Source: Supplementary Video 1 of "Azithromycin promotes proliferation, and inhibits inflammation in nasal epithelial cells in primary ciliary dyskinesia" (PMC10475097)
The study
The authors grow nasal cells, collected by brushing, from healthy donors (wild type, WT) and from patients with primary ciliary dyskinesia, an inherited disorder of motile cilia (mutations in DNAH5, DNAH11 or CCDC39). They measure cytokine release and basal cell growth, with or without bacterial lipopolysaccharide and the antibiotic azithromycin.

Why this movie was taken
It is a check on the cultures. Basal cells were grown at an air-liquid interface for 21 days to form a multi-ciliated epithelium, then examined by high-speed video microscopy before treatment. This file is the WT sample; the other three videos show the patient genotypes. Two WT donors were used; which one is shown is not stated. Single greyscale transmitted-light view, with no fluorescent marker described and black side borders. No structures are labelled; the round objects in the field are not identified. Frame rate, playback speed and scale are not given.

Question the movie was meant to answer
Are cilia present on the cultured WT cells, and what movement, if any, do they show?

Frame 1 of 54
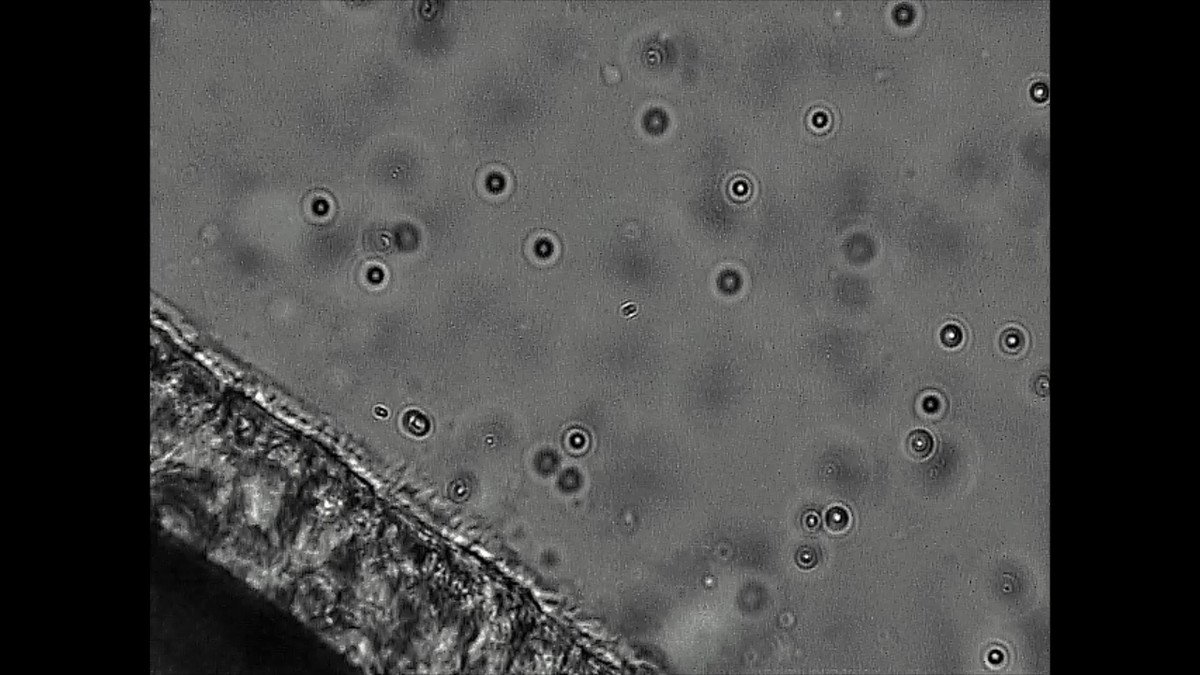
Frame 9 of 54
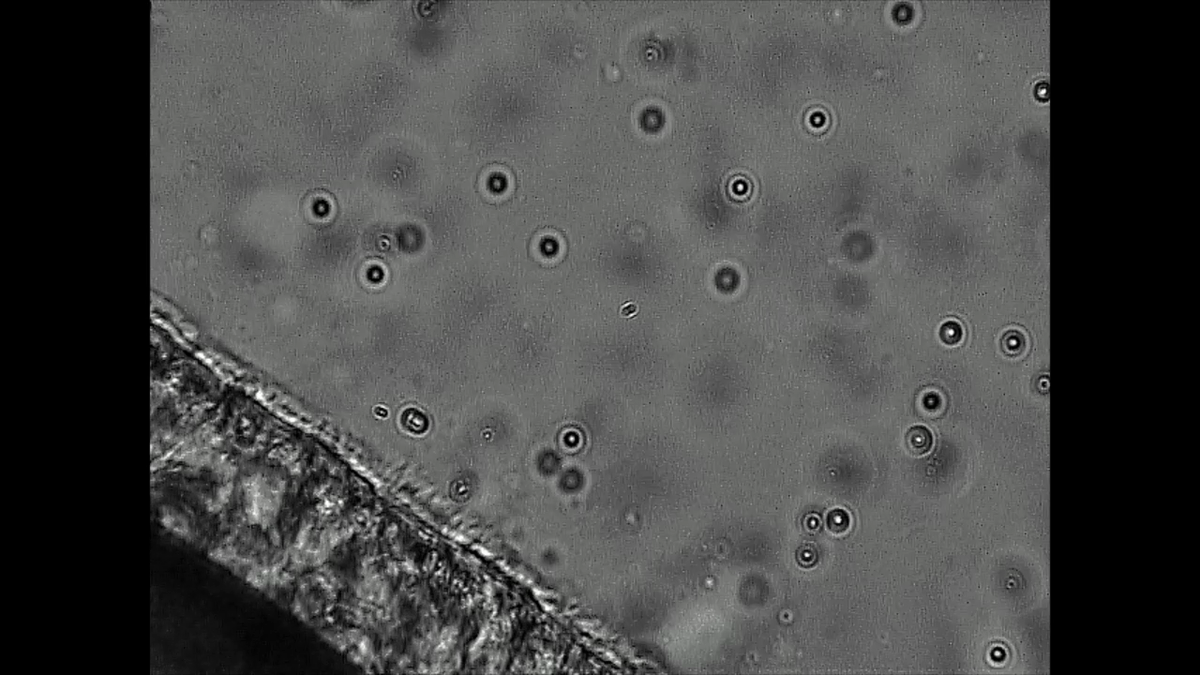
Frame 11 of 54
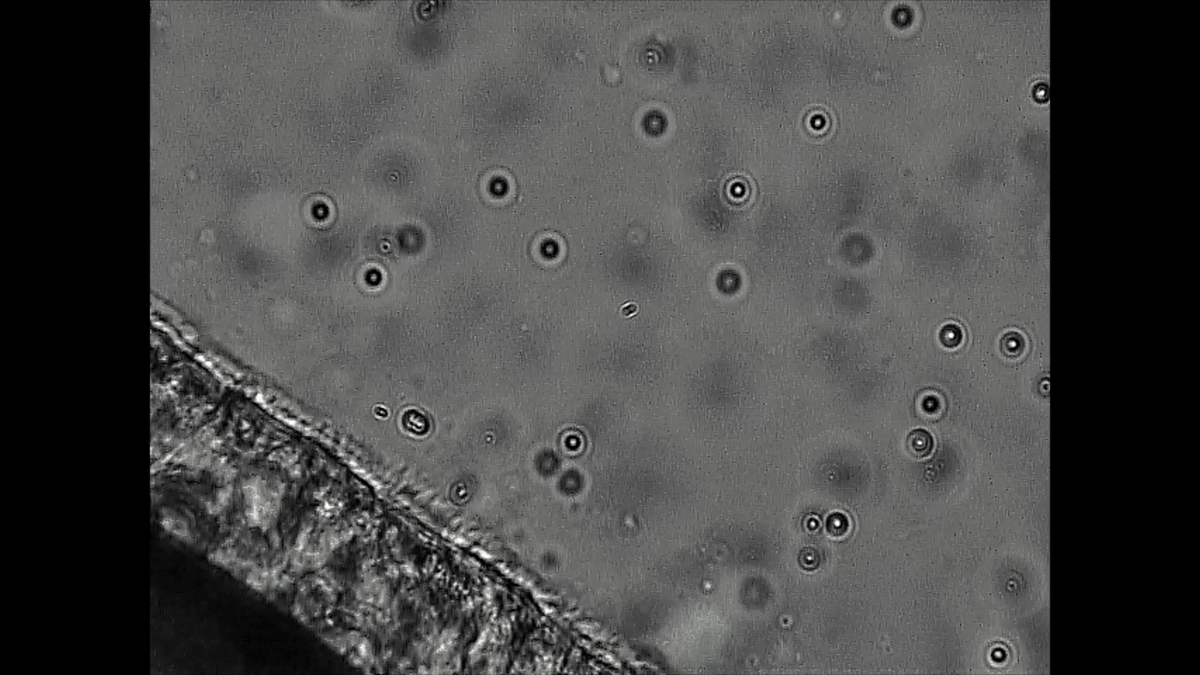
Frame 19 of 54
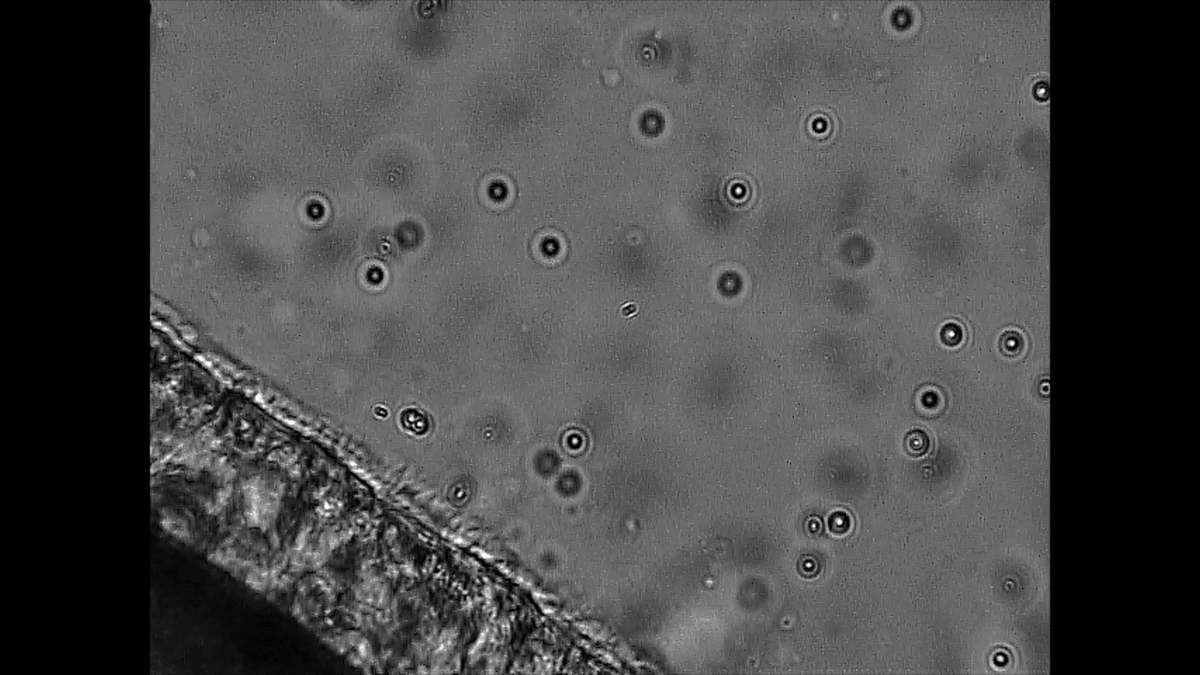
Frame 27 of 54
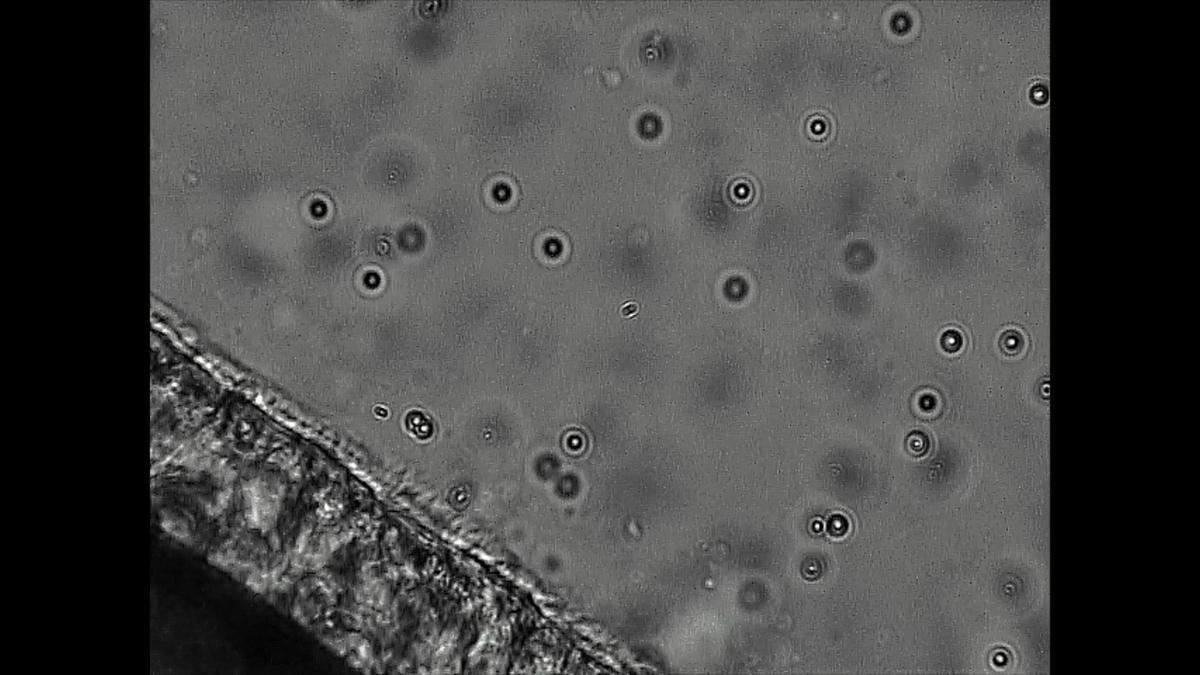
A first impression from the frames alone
The granular body's interior reorganises more than its small travel seems to allow for a free Brownian sphere. Seen: the bright interior goes from a bar (frames 1-9) to three or so separate spots (about 12-35), back to a bar (42-51), then to spots again, while the body ends only about a quarter of its width from where it started and its outline stays obliquely oval. Established: for a free sphere, turning about one radian goes with roughly one radius of wandering per axis, whatever the viscosity or frame rate. Such small travel would therefore predict thermal turning of only tens of degrees. Inference: something extra may be at work, such as granules moving inside a living or swollen cell, local shear from the flickering cilia, or a loose tether that stops travel but not turning. This qualifies the earlier reading of thermal rotation. Caveat: a modest out-of-plane tilt or small focus change can redraw such a pattern.

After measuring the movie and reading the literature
A floating oval particle rocks; its insides follow
One small oval body floating above cultured nasal cells seems to rearrange its insides, but the pattern changes along with its outline and partly returns later, as expected if the whole body is rocking, and its turning is not clearly more than its drift would predict.

Above the ciliated edge of this wild-type nasal culture floats one oval body with bright inclusions. The first reader saw its interior go from a bar to spots and back while its outline and position hardly changed, and suspected something beyond free thermal motion. The tests that would settle this (a z-stack, dyes, stopped cilia, a known frame rate) cannot be run here, and only this 1 body, in 1 of 4 movies, can be measured.

The interior change is real, across 27 distinct images. The outline is not constant: its long axis goes from about 29 to 34 and down to 28 pixels while the short axis stays at 22-23. A fit to the outer halo agrees, with smaller change. One axis shrinking while the other holds is what an elongated object does when it tips in depth.

Three findings favour a rocking body over moving granules. The line joining the two spots turns with the outline in 14 images (r 0.83). The early bar partly returns late: aligned likeness is 0.80-0.91 to frames 47-51, against a mean of 0.71-0.76 to mid-film. Interior likeness also falls as projected length differs, even in the core alone. Against this, the last link is not significant for images far apart when the halo length is used (r about -0.4), and the return is imperfect, so some internal motion or change of the body's own height may add. A shared focus change is unlikely: 15 particles show none.

Is the turning too large for the travel? The body moved about 8 pixels relative to the tissue, like its neighbours. In-plane turning exceeds a free sphere's prediction at one interval (6.0 against 3.0-4.1 degrees) and four (10.9 against 5.9-8.0), matches at eight (12.2 against 9.8-13.4) and falls below at thirteen (7.0 against 13.6-18.5). This looks like noise on a slow wander, but noise was not measured separately. A first simulation of tilt suggested a rare excursion; a second, using halo lengths with noise, reproduces the range in 3.5-79% of runs at the predicted step sizes. An excess is therefore not shown, nor ruled out.

The paper uses the video as a motility check; none of its five figures shows it. Rocking of elongated Brownian particles in bright field is established (PMC8076158). Seen: an outline and interior that change together in one body. Inferred: rigid, mostly thermal rocking. Untested: any ciliary contribution and what the body is.

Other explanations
1. Granules moving inside a living or swollen cell as the main cause: about 10%. Against: pattern follows outline and partly recurs. For: similarity is not 1, and far-apart links are weak by the halo measure. Small internal motion on top of rocking is not excluded.

2. The body's own height change (defocus): about 10% as main cause. Its own height cannot be measured. Against: short axis steady while long axis changes. A whole-field focus change is about 2%: 15 particles show no shared defocus (mean |r| 0.18, null 0.16), tissue sharpness drifts only a few percent.

3. Ciliary shear adding to thermal rocking: about 12%, overlapping with the main reading. For: fringe flickers (SD 20-40 against 4.7 in fluid), short-lag turning above prediction. Against: flicker mostly falls near fluid level 20-35 px out (one of five lines stays raised to 34 px); in-plane angle wanders both ways; a neighbour drifts the opposite way. Untested: no stopped-cilia control.

4. Loose tether: under 5%. Travel resembles free particles, but lag-1 MSD is at their lower end.

5. A sample jolt or missing images between f9 and f11 sharpening that switch: possible; the largest shared jump, 2.5 px, falls there.

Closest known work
Nearest: PMC8076158 (opened, passages). Peanut-shaped Brownian colloids in bright field; rotational diffusion from in-plane angle and apparent aspect ratio; out-of-plane rotation changes the apparent shape. Same: elongated particle whose projected shape and angle vary. Differs: calibrated time, many particles, no epithelium. What is left as new: only the setting, one unidentified body beside ciliated cells.
PMC4975472 (opened, passages): particles or cell debris tracked over ciliated bronchial cultures to map mucus flow. Same: debris above airway culture. Differs: organised transport, no particle rocking in the passages read.
PMC4086434 (not opened, listing): rotational tracking in gels by X-rays; differs in method and medium.
PMC7700393 (not opened, listing): nasal ALI cultures for PCD diagnosis; shares only the culture type.

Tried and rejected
Single-threshold outline exaggerates the f9-11 change (a side notch opens), so other levels and a halo fit were used; the change survives but is smaller. Halo angle disagrees with threshold angle (r 0.14), so registration, validated on synthetic 5, 10 and 20 deg turns, was added. The first similarity mask (9 px) included rim and was partly circular; rerun with 7 and 5 px and with shuffled controls: holds at short and middle lags with the halo length, not at long lags. First tilt simulation replaced by one on measured lengths with noise. Shared focus change tested and rejected. Tether tested against free particles and not supported. First drift code failed. Two rod-like marks near (380,411) and (629,309) are fixed to 0.1 px and sit at the matching camera position in all 4 movies: camera dirt.

